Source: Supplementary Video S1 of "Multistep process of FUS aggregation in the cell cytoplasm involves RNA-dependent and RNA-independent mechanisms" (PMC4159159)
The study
FUS is linked to neurodegenerative diseases such as ALS, in which it can be mislocalized to the cytoplasm. The authors transiently express normal, mutant, truncated and chimeric FUS in cultured cells and examine where the protein goes, what forms it takes, and how RNA, stress and blocked transcription affect it.

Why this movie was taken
It is part of the basic description of cytoplasmic FUS in cells given no added stress or drug. A COS7 cell (monkey kidney line) was transfected with a plasmid encoding GFP-fused FUS R522G, a variant with an ALS-associated substitution in its nuclear localization signal. Green is GFP, so it reports the FUS fusion protein; there is no other marker. Imaging began 12 h after transfection, on a cell chosen because its cytoplasmic FUS was both diffuse and in small granules at time zero. Single panel, live confocal microscopy, 75 frames about 5 min apart, about 6 h 10 min in total. The elapsed-time clock is at bottom left, the date and time of day at top right. Scale bar 25 µm.

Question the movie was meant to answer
How does the distribution of GFP-FUS R522G in an unstressed cell behave over several hours, and do its granules change in number, size, shape or position?

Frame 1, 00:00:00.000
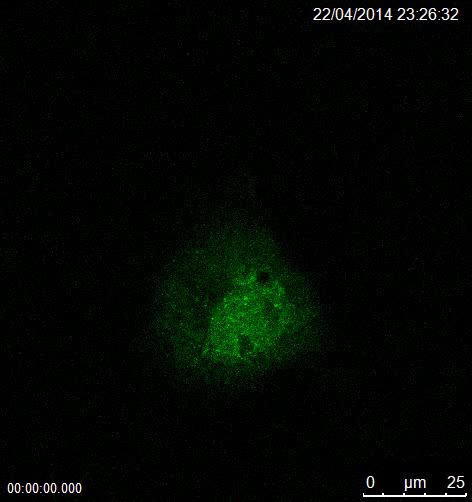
FUS is a mainly nuclear RNA-binding protein that takes part in transcription and splicing. Its C-terminal nuclear localization signal is recognised by the import receptor transportin, and R522G weakens that signal, so newly made protein enters the nucleus less efficiently and builds up in the cytoplasm. There, its RNA-binding domains and its disordered, self-associating N-terminal region can gather it with RNA into granules. This COS7 cell has no added stress, so the movie tests whether mislocalized FUS, as plasmid expression continues, stays dispersed, remains in small granules or reorganises into larger assemblies.

At 12 h after transfection, expression is still low and GFP-FUS R522G occupies both compartments. The brightest region, an oval roughly 20 µm across, is probably the nucleus, which would mean import is impaired but not abolished; there is no nuclear marker to confirm this. The dark gap low within it fits a nucleolus, from which FUS is usually excluded, while the round one at its upper edge could be a nucleolus or a cytoplasmic vacuole. Around it, the cytoplasm holds a dimmer, diffuse pool that thins toward the cell margins. Some fine puncta may be the small granules for which the cell was chosen, but the weak signal makes them hard to separate from noise, and no large assemblies are present.

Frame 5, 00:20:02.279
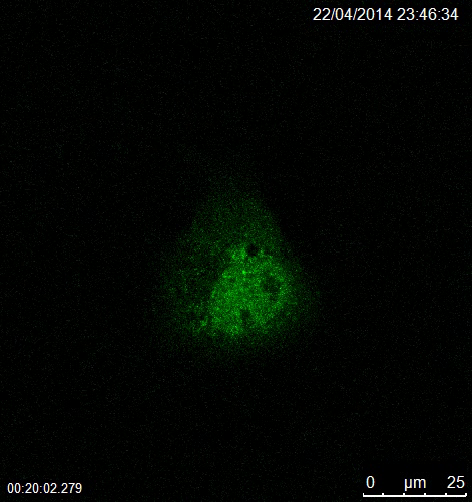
The mutant FUS has not begun to assemble: over these 20 minutes it stays mostly diffuse in both compartments, with no large granules. A second FUS-poor hollow, barely visible at the start, is now clear inside the bright oval and persists alongside the lower one. Two such gaps, probably nucleoli, strengthen the case that the oval is the nucleus. One small bright spot persists near its upper part, so it is a real local concentration rather than noise, though probably nuclear and not one of the cytoplasmic granules. The round hole at the nuclear edge is about as dark as the background, which favours a vacuole.

The cytoplasm around and below the nucleus dimmed within the first five minutes, too fast for protein loss or import alone; a focus shift is likelier. Faint specks beside the nucleus may be granules, but they cannot be followed reliably. The whole cell shifts about 6 µm, narrow end first, which could be migration or stage drift.

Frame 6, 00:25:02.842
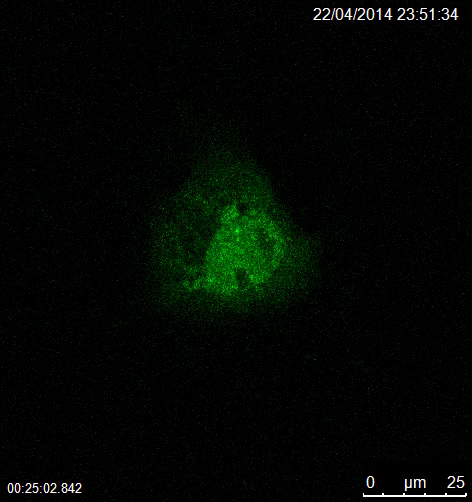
GFP-FUS R522G stays mostly diffuse in both compartments, with no sign of assembly into larger bodies. The nucleus, its FUS-poor gaps, the hole at its edge and the bright spot all move together by roughly 10 µm in five minutes. That is much faster than COS7 cells usually crawl, and the internal layout is preserved, so stage movement is the likelier cause; it also weakens migration as an explanation for the earlier shift.

The lower gap now looks larger, while the edge hole and the other gap are less distinct. This fits a slightly different optical slice better than three separate structural changes, and could also explain why the surrounding cytoplasm is easier to see.

A small irregular patch of FUS beside the lower flank of the nucleus keeps its place relative to the nucleus. It is probably a real cytoplasmic concentration, perhaps a cluster of fine granules, but individual granules cannot be resolved or counted.

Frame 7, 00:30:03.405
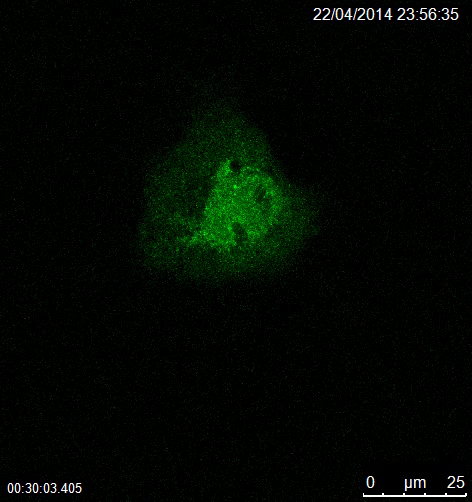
GFP-FUS R522G remains mostly diffuse, and no large granules have formed after 30 minutes. The cytoplasm is now brighter and easier to trace to its margins, while the hole at the edge of the bright region is crisp again. The return of the hole supports the earlier focus explanation, so the stronger cytoplasmic signal is not good evidence of new synthesis or export from the nucleus; the nuclear and cytoplasmic pools brighten together, with the cytoplasm still at about a third of nuclear intensity. The cell moves another 11 µm or so with its internal layout intact, again fitting stage movement.

The cytoplasmic patch now looks like a tapering extension of the bright region, with no separable granules. The pointed upper end beside the hole and the nearly straight flank do not fit a smooth nuclear outline, so FUS-rich cytoplasm probably lies against the nucleus at these places and blurs its border. The single bright spot persists without obvious growth and lies within the nuclear outline. In other work, overexpressed FUS is enriched in small nuclear dots that overlap paraspeckles, in COS7 cells among others (PMC3976330), so a paraspeckle is plausible, though unmarked here.

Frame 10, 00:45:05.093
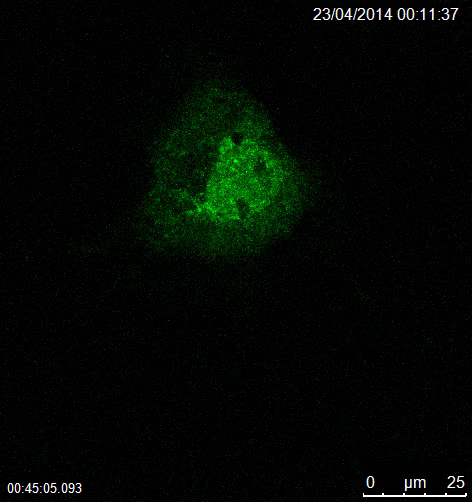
GFP-FUS R522G is becoming less evenly spread, but has not formed large bodies. The tapering extension beside the nucleus now breaks into a few brighter clumps, the largest about 2 µm² in area, and the surrounding cytoplasm is speckled with dim patches between. Distinct cytoplasmic spots roughly double since 30 minutes, while the mean cytoplasmic signal hardly changes. Early clustering with RNA is plausible; a sharper focal plane could also reveal granules already there, and single specks still cannot be followed. The bright nuclear spot has not clearly grown, so it gives no evidence of steady recruitment.

A rounded contour shows along the nuclear side away from the extension, most clearly around 35 minutes. It supports a smooth nucleus with richer cytoplasm lying against its straighter flank.

The body moves about 6 µm, mostly early, and most of the narrow upper margin moves with it, so stage movement explains most of the shift. Only the faintest tip of that margin lags, and a faint lateral process appears, so any real reshaping is still slight.

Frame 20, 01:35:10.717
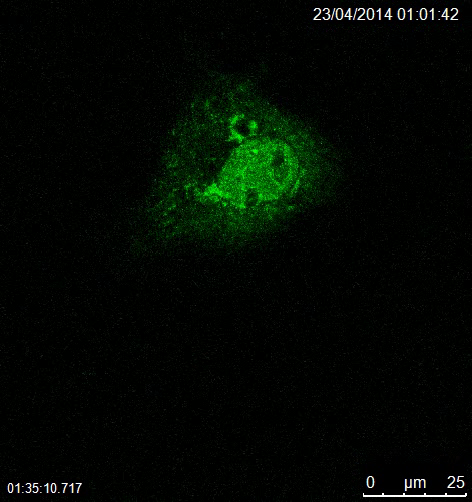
Cytoplasmic FUS is shifting from an even haze towards small granules and local clusters. Distinct spots increase from about 2 to 4 per 100 µm² of cytoplasm while the haze between them stays level, and from about 70 minutes they stand out especially near the cell margins. This fits diffuse protein condensing with RNA, although a sharper focal plane may add to the contrast, and single granules still cannot be followed across frames. The juxtanuclear extension grows into a denser clump, its bright area rising from about 2 to 8 µm².

The clearest reorganisation surrounds the round hole. FUS-rich clumps flank it early, then enclose most of it by 95 minutes in a broken ring about 6 µm across, while the hole separates from the bright oval. It is therefore probably a cytoplasmic vacuole, with FUS collecting around it or being crowded there by organelles.

The oval now has a smooth, rounded boundary enclosing FUS-poor gaps, as expected of a nucleus, still rich in mutant FUS. Its pool is mostly even apart from a small bright spot near its upper part, possibly a paraspeckle. A faint arc just outside the nucleus is new but unexplained.

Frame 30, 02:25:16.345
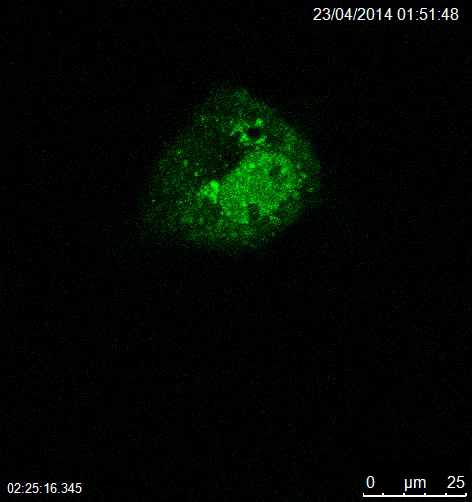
Cytoplasmic FUS continues to gather into granules and clumps, and distinct spots rise further to roughly 5–6 per 100 µm² of cytoplasm. The nuclear pool stays nearly even around its two FUS-poor gaps, with one small bright spot persisting. The juxtanuclear patch reorganises most clearly. Its loose, strand-like tail shortens and reappears, most visibly at about 125 minutes, and only by about 140–145 minutes is it a compact knot with a dark seam between it and the nucleus, so it is cytoplasmic. Its bright area does not increase overall, so this is mainly compaction. Neighbouring granules coalescing would fit, but no fusion is resolved, and crowding by organelles could also pack them together.

Around the probable vacuole, the FUS collar breaks into separate, shifting clumps while the hole itself keeps roughly its size. The collar is therefore not a stable shell. The arc beside the nucleus is gone by about 115 minutes, and small clumps occupy that side instead.

The cell also draws in its lateral points, narrowing from roughly 52 to 45 µm, and its footprint falls by about an eighth. This real retraction probably thickens and crowds the cytoplasm, so brighter granules need not all mean new recruitment. Whether it reflects ordinary motility or mild stress is unclear.

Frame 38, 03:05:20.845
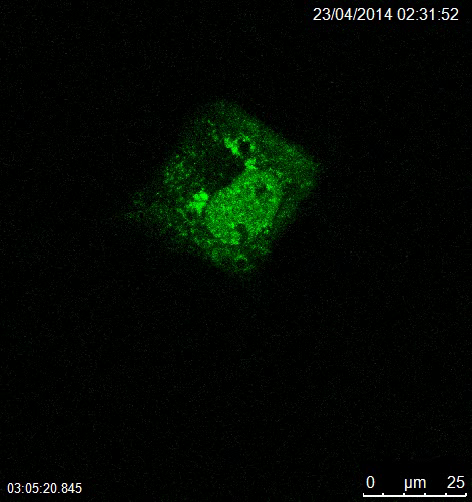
Cytoplasmic FUS is assembling into a few large perinuclear bodies. The juxtanuclear knot, already brighter than the nucleus, grows by more than half: its bright area rises from roughly 7 to 12 µm², while nuclear brightness hardly changes. It stays lobed, which fits granules joining a cluster, although some of the gain could come from better focus. Beside the vacuole, loose strands pack into one thick clump, while the arc below the hole flattens into a bar and then shortens into a body near the nuclear tip. Their irregular outlines fit granules held together, perhaps through shared RNA, better than fully fused droplets. Both sites border a FUS-poor zone, where organelles may exclude FUS and confine the clumps.

The cytoplasm on the side of the nucleus away from the knot loses most of its small clumps and becomes smooth as its corner spreads, so granules there dispersed, moved or left focus. On the knot's side, a process re-extends and fine granules stay plentiful. The cell's footprint barely changes while the knot grows, which weakens simple crowding by retraction.

The nuclear pool remains largely even. Its lower gap at times opens to the nuclear edge, so it may be an indentation rather than the nucleolus I proposed.

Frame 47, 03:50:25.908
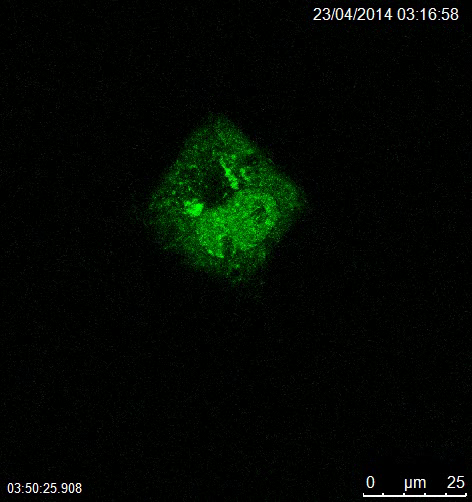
Cytoplasmic FUS is still being rearranged, but not steadily gathered into larger bodies. The juxtanuclear knot becomes smoother while staying about 4–5 µm across, so its growth has stopped. The clump by the vacuole and the body near the nuclear tip instead stretch along the FUS-poor zone, line up by about 215 minutes and end as a beaded strand roughly 7 µm long. A free liquid drop would round up, so these are more likely granule clusters shaped by organelles or the cytoskeleton. The strand parts from the fading vacuole yet still follows that zone, which makes the zone's organelles, perhaps Golgi around the centrosome, the likelier constraint.

The cell meanwhile draws in: its lateral process retracts and its footprint falls by about a sixth. Diffuse cytoplasmic FUS brightens by roughly a quarter while the nucleus does not, as expected if the cytoplasm thickens within the optical section. Fine granules stand out less against this haze and become fewer, but per area of cytoplasm they are nearly as frequent as before, so widespread dissolution is not shown.

The nucleus bends into a bean shape around the FUS-poor zone, and its lower gap becomes a slit reaching the edge, supporting an indentation.

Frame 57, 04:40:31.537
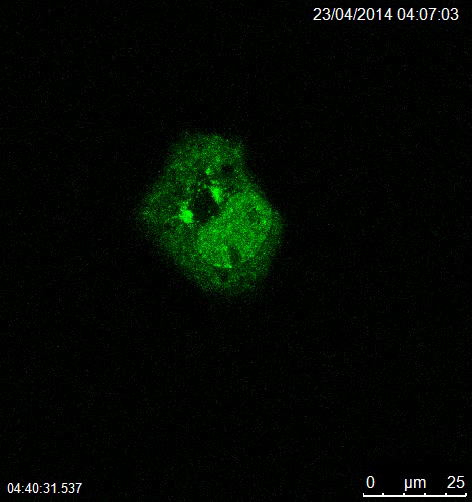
The large FUS clusters persist but do not grow, while the cell loses its pointed corners. The beaded strand shortens, loosens again around 255 minutes, then pulls into a body about 4 µm long close to the nucleus, leaving one or two separate granules behind. This back-and-forth fits granules tethered together and rearranged, not steady recruitment. The knot stays irregular and becomes smaller, losing about a quarter of its bright area.

The FUS-poor zone narrows and the two clusters come closer, from roughly 12 to 9 µm apart, yet remain on opposite sides of it without merging. That supports organelles there, still unidentified, keeping them apart.

Fine granules thin out in the outer cytoplasm, from about 5 to 3–4 per 100 µm², but not near the clusters, where specks persist around the FUS-poor zone. The footprint shrinks by only about 4%, so thickening alone is a weaker explanation and some outer granules probably dispersed or moved inward. Diffuse cytoplasmic FUS keeps brightening relative to the nucleus. The nucleus loses much of its bend as the zone shrinks, suggesting flexible deformation by its surroundings; its lower slit persists, with a thin FUS-rich line along the adjoining edge whose compartment is unresolved.

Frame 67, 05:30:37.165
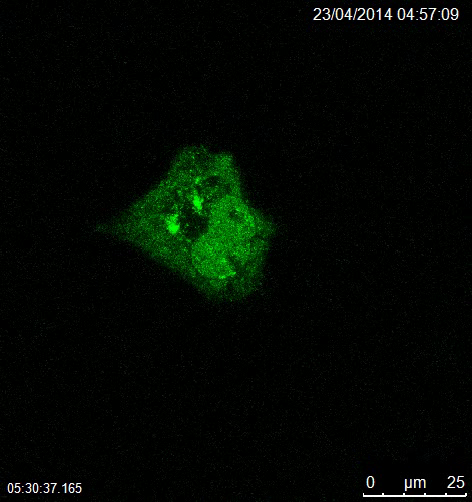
The cell changes shape without regaining area, while the two large FUS assemblies persist without steady growth. A lateral process on the knot's side pushes out from about 290 minutes and ends as a long taper, and a small point forms on the opposite side, widening the cell from roughly 37 to 45 µm. The footprint nevertheless falls by about another 5%, so this is local protrusion, probably actin-driven, rather than renewed spreading. It shows that the cell can still protrude, but does not by itself exclude FUS toxicity.

The knot keeps its size and irregular outline. The other cluster draws out into a narrow strand by about 315 minutes, then becomes lumpy and branched again, supporting tethered granules under mechanical rearrangement. The clusters, the FUS-poor zone and the nucleus shift together by 3–5 µm, with the clusters still about 8–9 µm apart, so they behave as one perinuclear unit.

The outer cytoplasm ends mostly smooth, with still fewer fine granules, while specks remain around the FUS-poor zone. Diffuse cytoplasmic FUS rises to about half the nuclear brightness without any rise in the total signal in the section, so thickening, released granule protein or redistribution could account for it without new synthesis. The nucleus turns more upright and becomes indented again beside the zone, its FUS still largely even.

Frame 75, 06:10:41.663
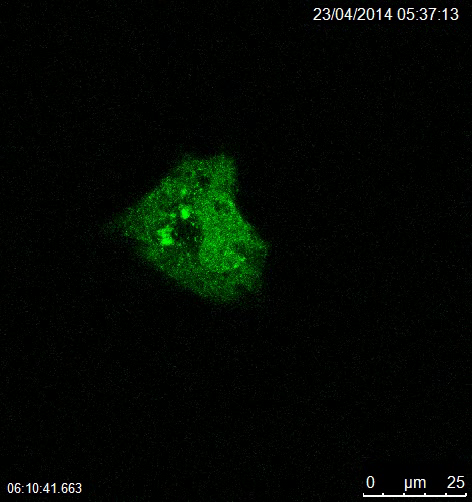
Cytoplasmic FUS ends the movie in the same mixed state, with granule clusters inside a persistent diffuse pool and no further growth into larger aggregates. The cluster that was drawn out and branched shortens gradually after about 350 minutes, from roughly 5 to 3 µm, into a rounder body with a separate granule nearby. Compaction fits, but some material may have detached or left focus, and a round outline alone does not prove liquid behaviour. The knot tightens until about 350 minutes, then spreads into a lobed outline, so rearrangement remains reversible.

The clusters stay about 8 µm apart and move with the FUS-poor zone by 2–3 µm, while the nucleus does not follow equally. This loosens my description of one unit that included the nucleus, and favours anchoring to the zone's organelles or cytoskeleton.

Diffuse cytoplasmic FUS changes little and remains clearly below the nucleus, at about 55% of its brightness and about 60% beside its upper border, which looks blurred. The total signal in the section drifts slightly down as the footprint shrinks by about 6%, so continued net accumulation is not supported here, although protein above or below the section is not seen. Fine specks remain mainly around the FUS-poor zone.

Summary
R522G weakens transportin binding about 200-fold in vitro (PMC3466232), so newly made FUS enters the nucleus inefficiently. FUS left in the cytoplasm can bind RNA and self-associate into granules, a mechanism known from other work and not tested here. In this COS7 cell, GFP-FUS is mostly diffuse for the first 30 minutes, brightest in the nucleus, with at most faint specks elsewhere. From about 45 to 145 minutes granules multiply and clumps collect beside the nucleus and around a probable vacuole. By 185 minutes they have assembled into a few large perinuclear clusters; the main knot grows from about 2 to 12 µm². Growth then stops. The knot slowly shrinks to about 8–9 µm², and the other cluster becomes a beaded strand about 7 µm long at 230 minutes, shortens, draws out again and ends as a rounder body. Meanwhile the cell's footprint falls by about two fifths between 95 and 370 minutes, outer granules thin out after about 230 minutes, and the haze rises from about 30% to 55% of nuclear brightness.

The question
The movie answers largely. Without added stress, cytoplasmic FUS passes from mostly diffuse to finely granular, and then also forms large aggregates that persist for hours. Detectable granules rise from under 1 to about 5–6 per 100 µm² of cytoplasm by 135 minutes; later they halve in the outer cytoplasm but remain around the clusters. Clusters grow for about three hours, then change shape reversibly and shift within the cell. Arsenite-treated cells in the same study form widespread granules from diffuse FUS within about 30 minutes, so spontaneous assembly here is slower and more focal. Individual granules could not be followed: focus changes, five-minute intervals and a single cell leave fusion, dissolution and exchange unresolved. The brightest cluster cores reach the display limit, so their protein content is not measured fully.

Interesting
1. Both large clusters stay at the edge of a FUS-poor zone beside the nucleus, which is often indented there. Centrosome and Golgi membranes might anchor the clusters and press on the nucleus. I am confident of the arrangement, not of the zone's identity. Golgi, centrosome and lamin markers, with nocodazole, would test it.

2. The nuclear pool stays largely even, apart from a small spot lasting through about the first 2.5 hours that may be a paraspeckle, while the dimmer cytoplasm makes clusters. RNA concentration modulates FUS phase separation (PMC10804745), so the RNA environment could differ. The contrast is clear; the cause is a guess. A paraspeckle marker, calibrated concentrations, and nuclear RNA depletion or RNA-binding mutants would test it.

3. Outer granules thin out while clusters persist and cytoplasmic haze brightens. Total signal in the section is roughly flat after about two hours, and the footprint is falling, so a thickening cytoplasm could explain much of the haze without more protein. Granules may dissolve or move inward, but the clusters do not grow during this loss, so feeding them is not supported. Fast z-stacks, photoconvertible FUS and whole-cell intensity with synthesis blocked would separate these possibilities.

